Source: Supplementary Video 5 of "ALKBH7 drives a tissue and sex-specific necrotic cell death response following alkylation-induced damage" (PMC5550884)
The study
The authors ask what the mitochondrial protein ALKBH7 does in the response of human cells, mouse cells and mice to DNA-damaging alkylating agents such as methyl methanesulfonate (MMS). They compare cells or animals with and without ALKBH7.

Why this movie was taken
It is a control in a set of live films of human embryonic kidney 293T cells. These cells carry a control construct ("control-sh" in the video legend; probably the "control-sg" line of the text, a CRISPR control targeting the AAVS1 locus), so ALKBH7 is not targeted. They were treated with MMS in serum-free medium for 1 h; the legend says 1.2 mM, the methods 1.0 mM. Video 3 has the same legend. Single panel: grey transmitted-light image with a green overlay; what the green reports is not stated. The methods give one image every 20 min; there are 80 frames, which would span about 26 h. When the first frame falls relative to treatment is not stated. No printed clock or scale bar.

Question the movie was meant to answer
How do the shape, attachment and appearance of control cells change, if at all, over the hours after MMS treatment, and when?

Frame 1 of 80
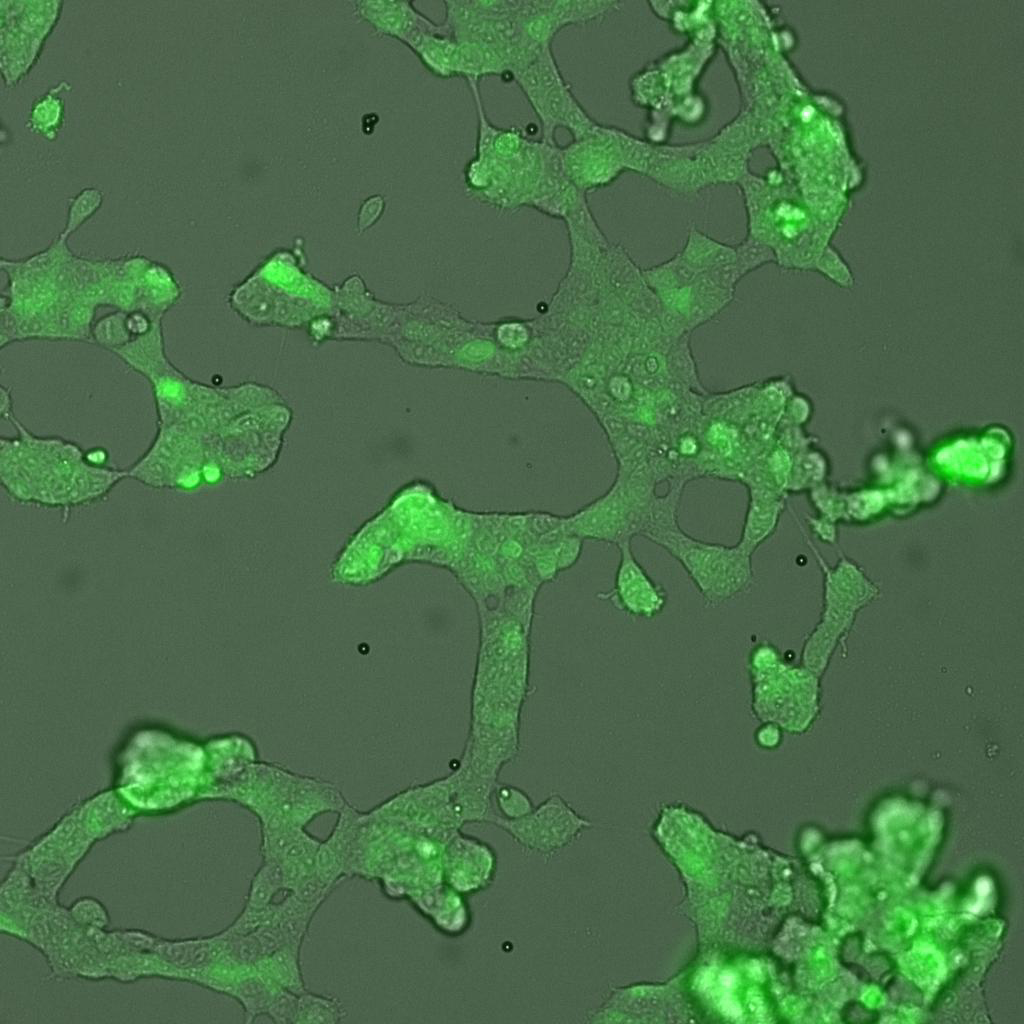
These HEK293T cells grow as a loosely attached, epithelial-like sheet, holding to the dish through adhesions and to one another through cell contacts, with their actin cytoskeleton keeping them spread. MMS methylates their DNA bases. In other work, base excision repair removes much of this damage, but its strand-break intermediates can overactivate PARP1, draining NAD and then ATP (PMC7010680). Heavily damaged cells may then lose ion control, swell and rupture in a regulated necrosis that earlier studies tie to ALKBH7 (PMC7442491). Because ALKBH7 is untargeted here, the film tests whether that response runs its course in control cells.

At this point most cells are still attached and spread, joined into branching cords around cell-free gaps, with smooth continuous borders, thin processes and, in places, discernible nuclei. Widespread swelling or detachment is not evident. Some cells are rounded or piled into refractile clumps with small blebs or debris at their edges; mock-treated control cells in a companion film start with similar rough, rounded clumps, so crowding or handling probably explains many of these. The fluorescent signal is diffuse and varies between cells. It could be a soluble fluorescent protein expressed unevenly, or partly the cells' own fluorescence, since its source is not stated; clumps also look brighter because they are thicker. Since the timing relative to MMS is unknown, this is a starting reference, not necessarily an undamaged state.

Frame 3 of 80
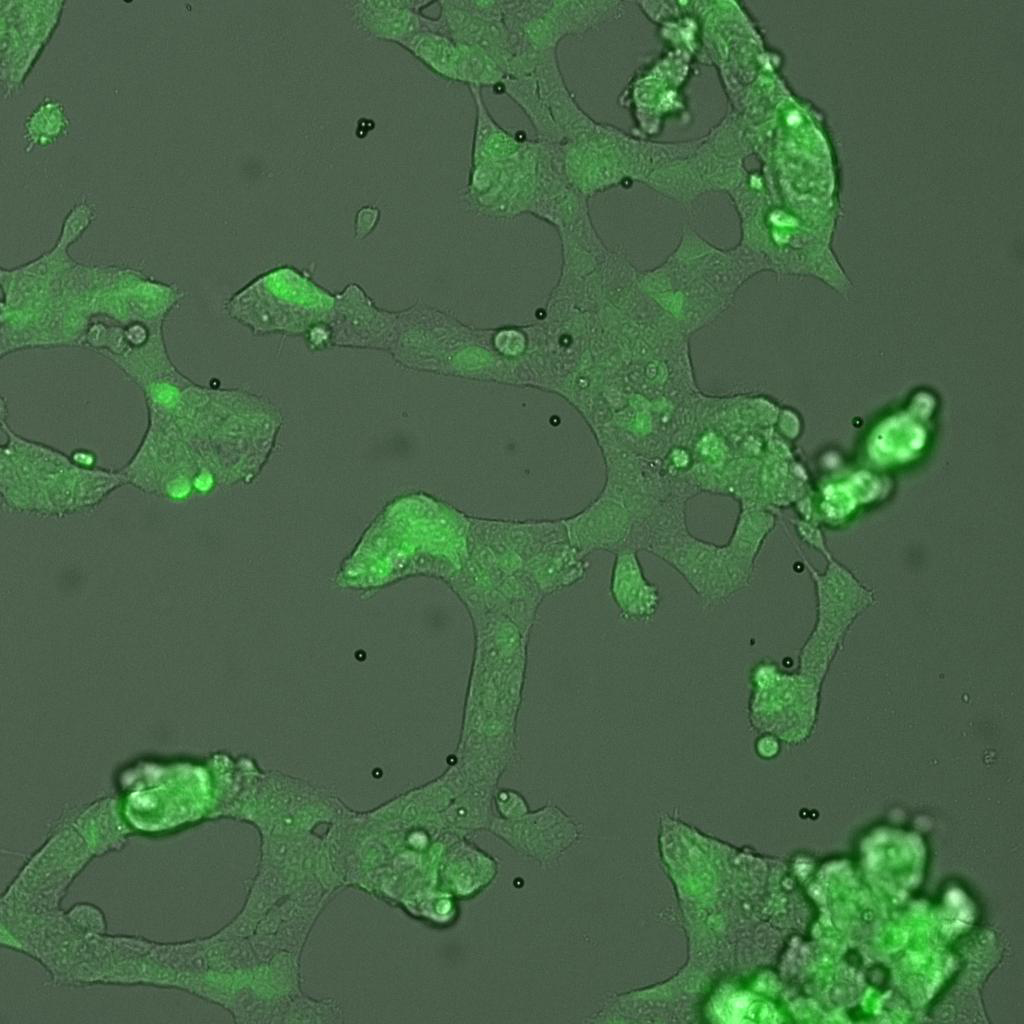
The cells are smoothing their edges and pulling together rather than failing: over these two intervals (about 40 min at the stated rate) they tighten contacts within the sheet, although the total area they cover does not grow. Slit-like gaps between neighbours shrink or close, bulging margins become flatter and more angular, and the corded network stays intact. The loose chain of rounded cells beside the central sheet draws in progressively and compacts against it, and the raised clump on the lower ring also becomes more compact. Local flattening of this kind usually needs integrin adhesion and actin-driven protrusion, while compaction probably reflects actomyosin tension through cell contacts, although fluid movement could have swung the loose chain.

Such work takes ATP, so most cells probably still have usable energy reserves, whatever DNA damage they carry. One plausible cause is recovery from serum-free treatment and washing: mock-treated cells in a companion film also smooth their rough edges early, so this step need not involve MMS. No widespread swelling, rupture or detachment is visible, and the fluorescent signal stays in the cells.

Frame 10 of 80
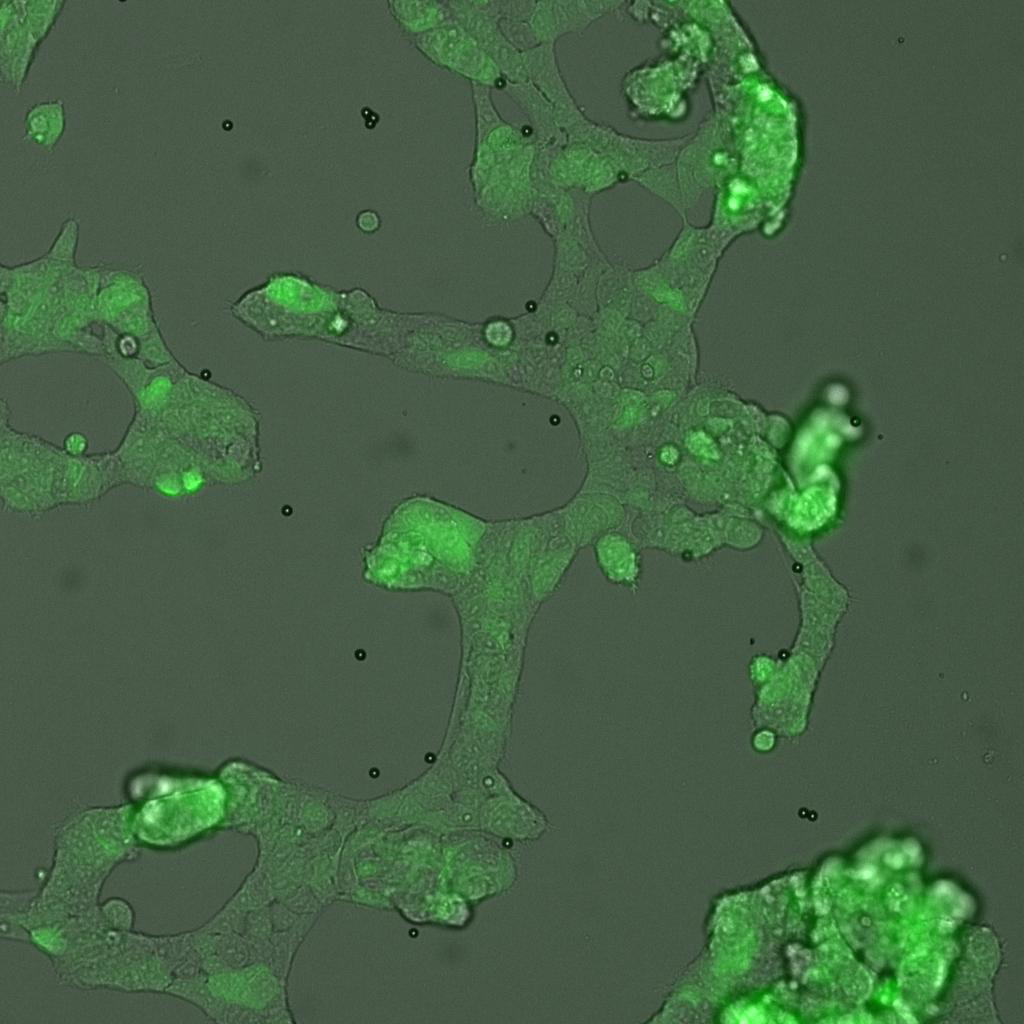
The sheet's tension is now probably beating its grip on the dish, so the cords shorten and thicken and the cells cover nearly a tenth less area over these seven intervals (about 2 h 20 min). Some retractions are abrupt: the spread margin beside the large clump pulls back within one interval early on, and the pointed tip of the upper right cord later lets go and recoils just as fast. Actomyosin tension released when an adhesion fails would produce such steps. Elsewhere the change is gradual: free ends blunt, the small gap in the central sheet nearly closes, and the loose chain settles against the sheet's edge. The smoothing I described earlier was therefore local or short-lived; compaction is the lasting trend.

Cell-cell contacts hold, the fluorescent signal stays in the cells, and I see no wave of swelling or rupture, so most membranes are probably intact. HEK293T cells hold loosely anyway, but mock-treated control cells in a companion film spread over the same period instead of contracting. Early MMS stress weakening adhesion or raising tension is therefore the likelier cause.

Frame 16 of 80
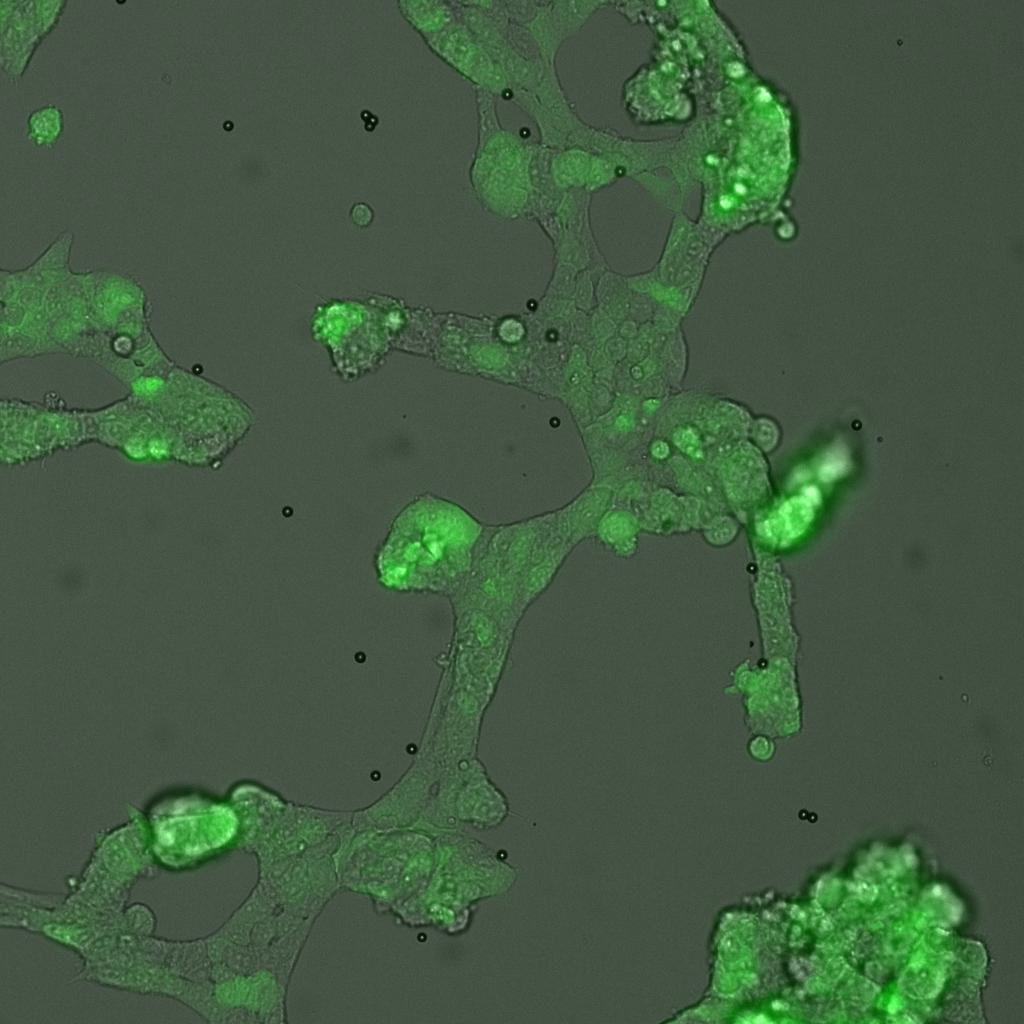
Contraction is now turning into surface damage in places: as cords lose their hold, their cells round up and their margins become rough and blebbed. Over these six intervals (about 2 h), the free end of the long side cord stays spread at first, then recoils within one interval and ends as a granular, knobbly clump. The lower limb of the neighbouring ring also pulls in fairly suddenly midway, while the cord hanging from the central sheet narrows and straightens more gradually. One rounded cell perched on that ring loses all its fluorescent signal within one interval early on and is left as two or three granular bodies, so at least this cell has died and lost its contents; a single loosely held cell could do so in any culture.

Small blebs probably form where actomyosin pressure pushes membrane off a weakened cortex, which still takes ATP. The smooth, clear bulges rounding out on the central sheet's edge are different: they could be early fluid-filled swelling, or just rounded cells. Most bodies remain attached and keep their signal, so general rupture has not begun. This spread of rough margins favours a developing stress response over simple loose adhesion. Serum deprivation and handling are unlikely to explain it, because mock-treated cells in a companion film stay smooth and spread.

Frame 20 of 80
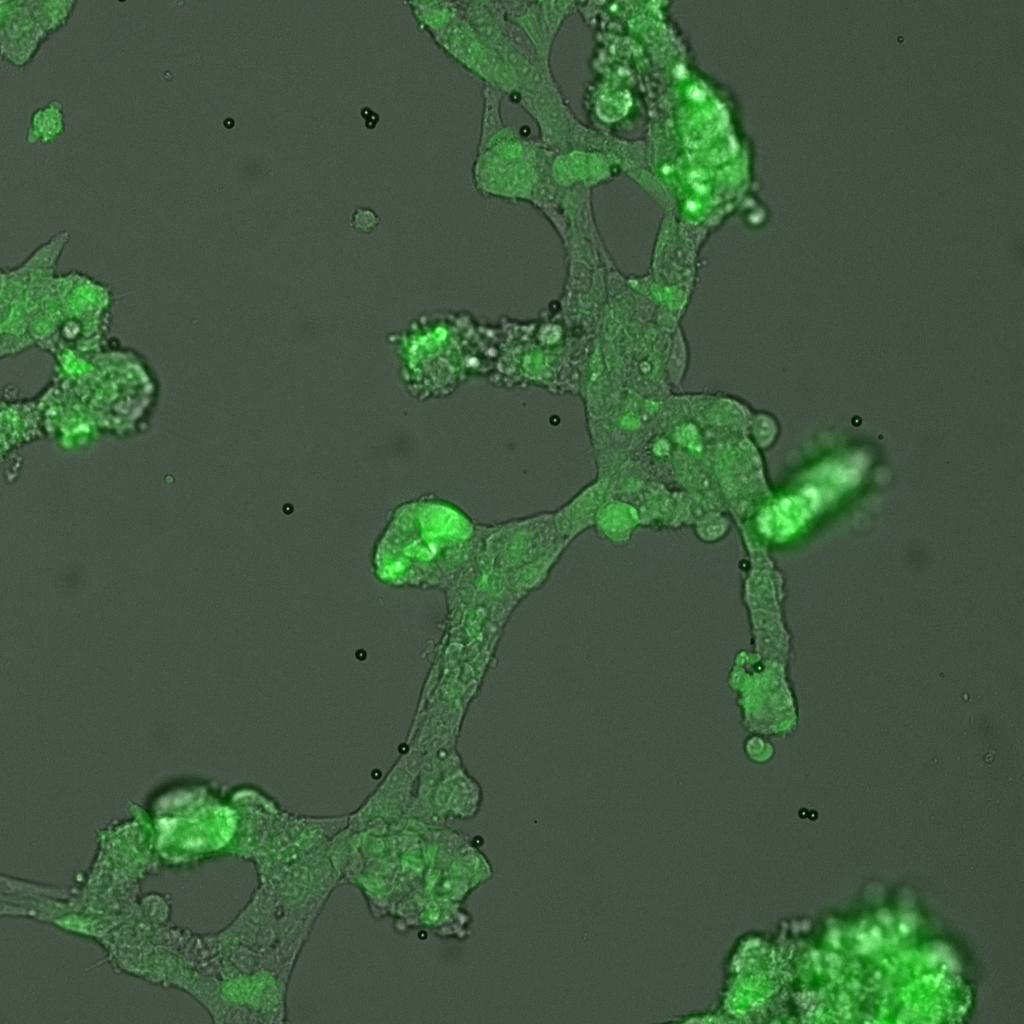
Blebbing and rounding now involve whole stretches of cord, not just free ends. Over about 80 min, the neighbouring colony's smooth pointed tip recoils within the first interval, then draws in further as a rough, rounded mass. The side cord lags: its end clump creeps toward the central sheet, then in the last interval its middle contracts abruptly into knobbly, refractile, still-connected bodies. The large clump also pulls in and lifts out of focus, suggesting it is losing its hold on the dish.

These cells probably blebbed as actomyosin pressure overcame a weakened cortex. That needs some ATP, so energy failure seems incomplete; early apoptosis or regulated necrosis could both look like this. The staggered timing suggests each group crosses a damage or adhesion threshold separately, with free ends most exposed.

The central sheet stays joined and spread. Its smooth bulges have barely grown, which weakens my suggestion of fluid swelling. Even blebbed cells keep green signal, so wholesale leakage is not evident.

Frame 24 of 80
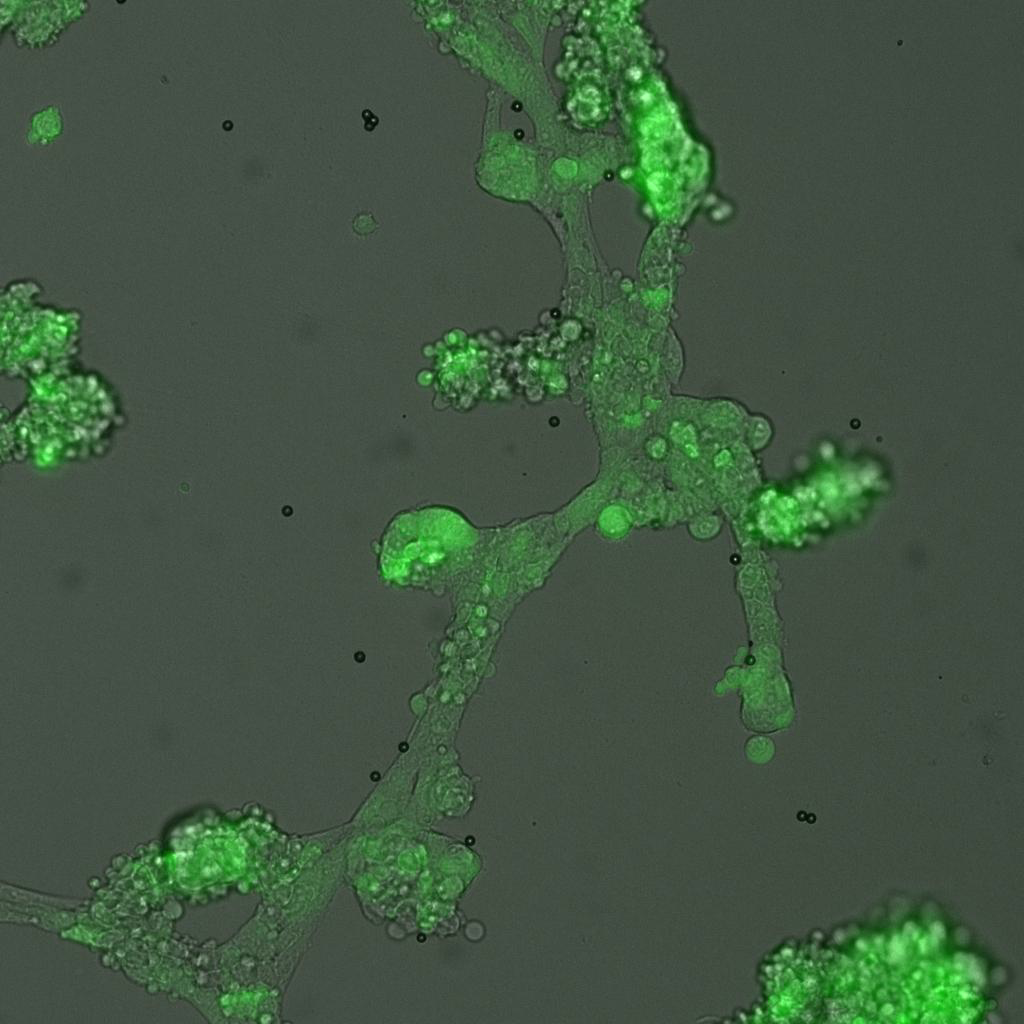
Membrane blebbing is spreading through cells that are still attached, and the blebs are maturing from small roughness into larger, smooth spheres. Over about 80 min, round blebs build up gradually along the long lower cord and the limbs of the lower ring, while the side cord's knobbly bodies swell into distinct beads. The smooth clump on the central sheet becomes beaded too. The colony facing the side cord keeps its pointed arm until midway, then recoils within one interval into a granular mass.

Healthy blebs usually retract within minutes as cortical actin reassembles. Here many bodies persist or enlarge across 20-min frames, so repair of the cortex is probably failing, perhaps with water entry as ATP-dependent ion control weakens. That partly revives the fluid-swelling idea I had downgraded, although the central sheet's own bulges still hardly grow. Blebbing before detachment also shows that lost adhesion is not always the first step. Most cells retain green signal, so I cannot call this rupture, or separate necrosis from apoptosis.

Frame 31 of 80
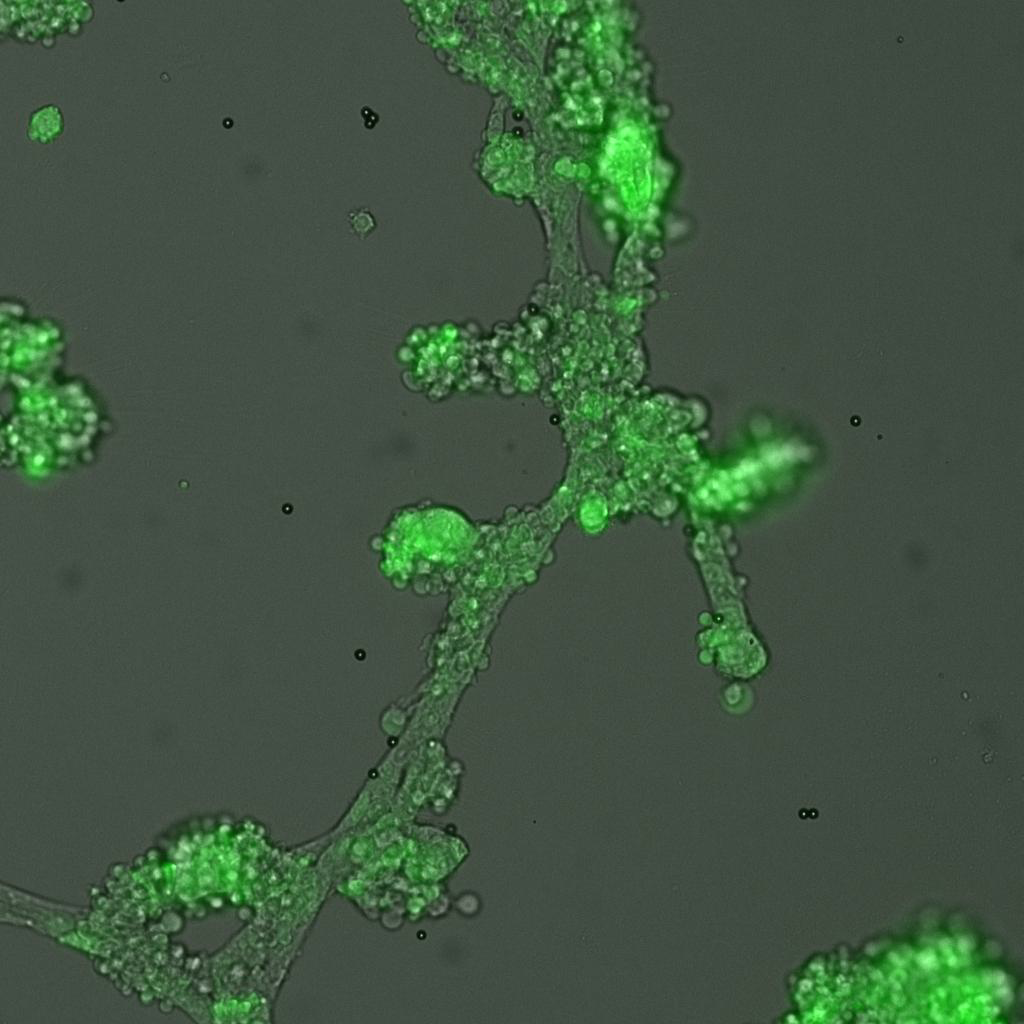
The central sheet, the main holdout until now, has joined the blebbing. Its upper part turns granular first, within the first 20 to 60 min; the broad lobe keeps a smooth margin for about an hour, then becomes knobbly and pulls in over the next 20 to 40 min. The rounded cell mass above it and much of the lower cord roughen around the same time, after which the pattern largely holds. A focus change falls on the last step and makes it look sharper than it was.

Such spreading suggests that neighbouring cells lost cortical support within an hour or two, perhaps as shared stress crossed a threshold or as contraction passed through cell contacts. This tempers my view that each group fails separately. The sheet shifts sideways and the hanging cord shortens, so tension still acts and adhesion is weakening, yet the network stays joined and attached.

Many small blebs on the sheet, rather than ballooning bulges, argue against simple fluid swelling there. A small round body just beyond the hanging cord's tip behaves differently: its granular part becomes eccentric inside a smooth, fluorescent balloon, as if water entered and soluble cytosol filled a bleb that lacks cortex. A pale bubble also stands out on the lower cord. The blebbed cells keep their signal, so wholesale rupture is still not evident, and apoptosis and regulated necrosis both remain possible.

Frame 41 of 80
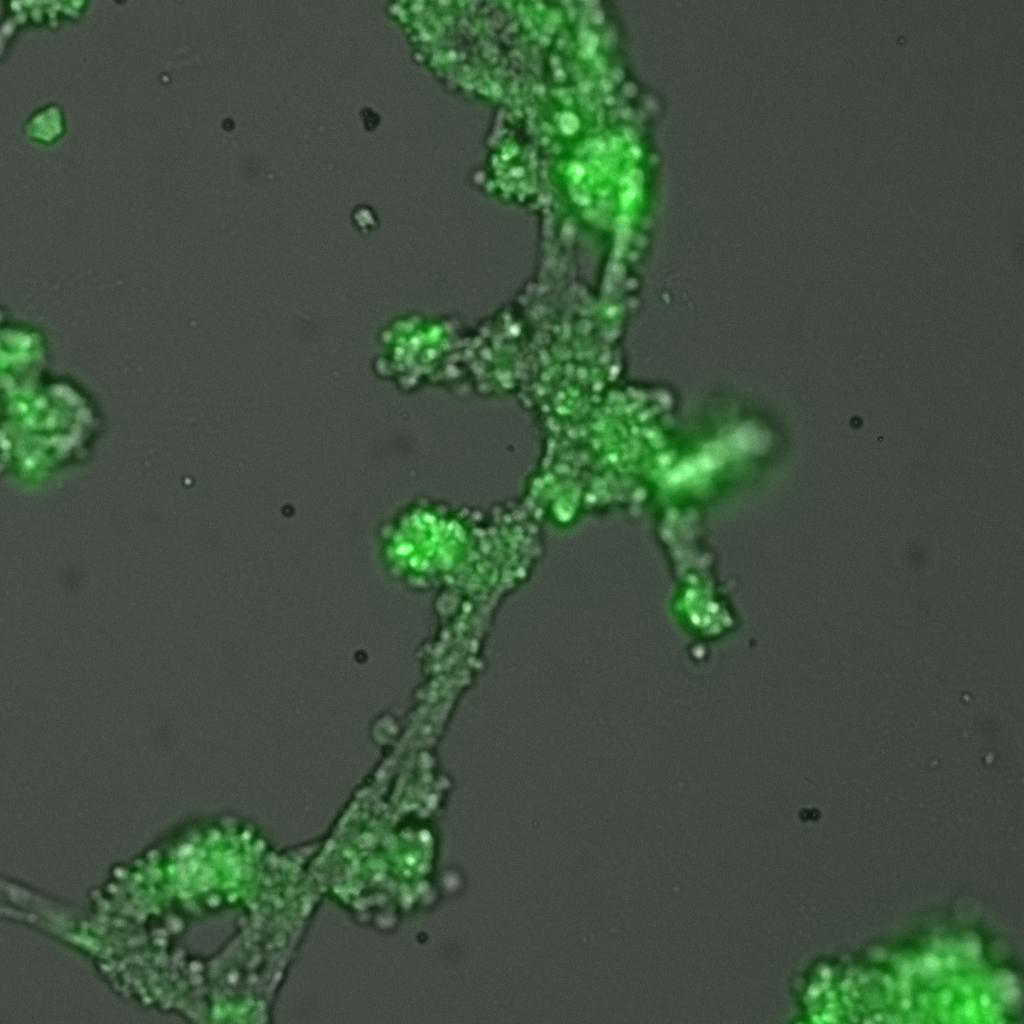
The cells are now mostly in a prolonged blebbed state, damaged but still joined and attached, and one of them has visibly lost its contents. The small body beyond the hanging cord's tip keeps its fluorescent balloon for about 2 h, dims within 20 min, and is empty in the next frame, leaving a granular core and, briefly, a faint round outline. A membrane that leaks its soluble contents while staying in place would look like this, so lysis of single cells has begun. The smooth lobe beside the lower cord keeps a smooth crown for roughly the first hour, then is fully broken into fluorescent beads within about another 40 min.

The bright upper clump rounds up, and the hanging cord draws in. Late on, the central sheet shifts sideways within about 40 min and the lower cord bends with it, so part of its grip has probably failed under tension, whether active or stored.

Blebs that last for hours suggest that cortical repair has stalled, probably with energy or ion control failing. Focus changes alter the apparent size and contrast of blebs, so neither further swelling nor shrinkage is certain in the sheet. Most beads retain their signal, so leakage is not general. The emptied balloon leans toward a necrotic ending, but apoptosis without phagocytic clearance, ending in secondary necrosis, remains possible.

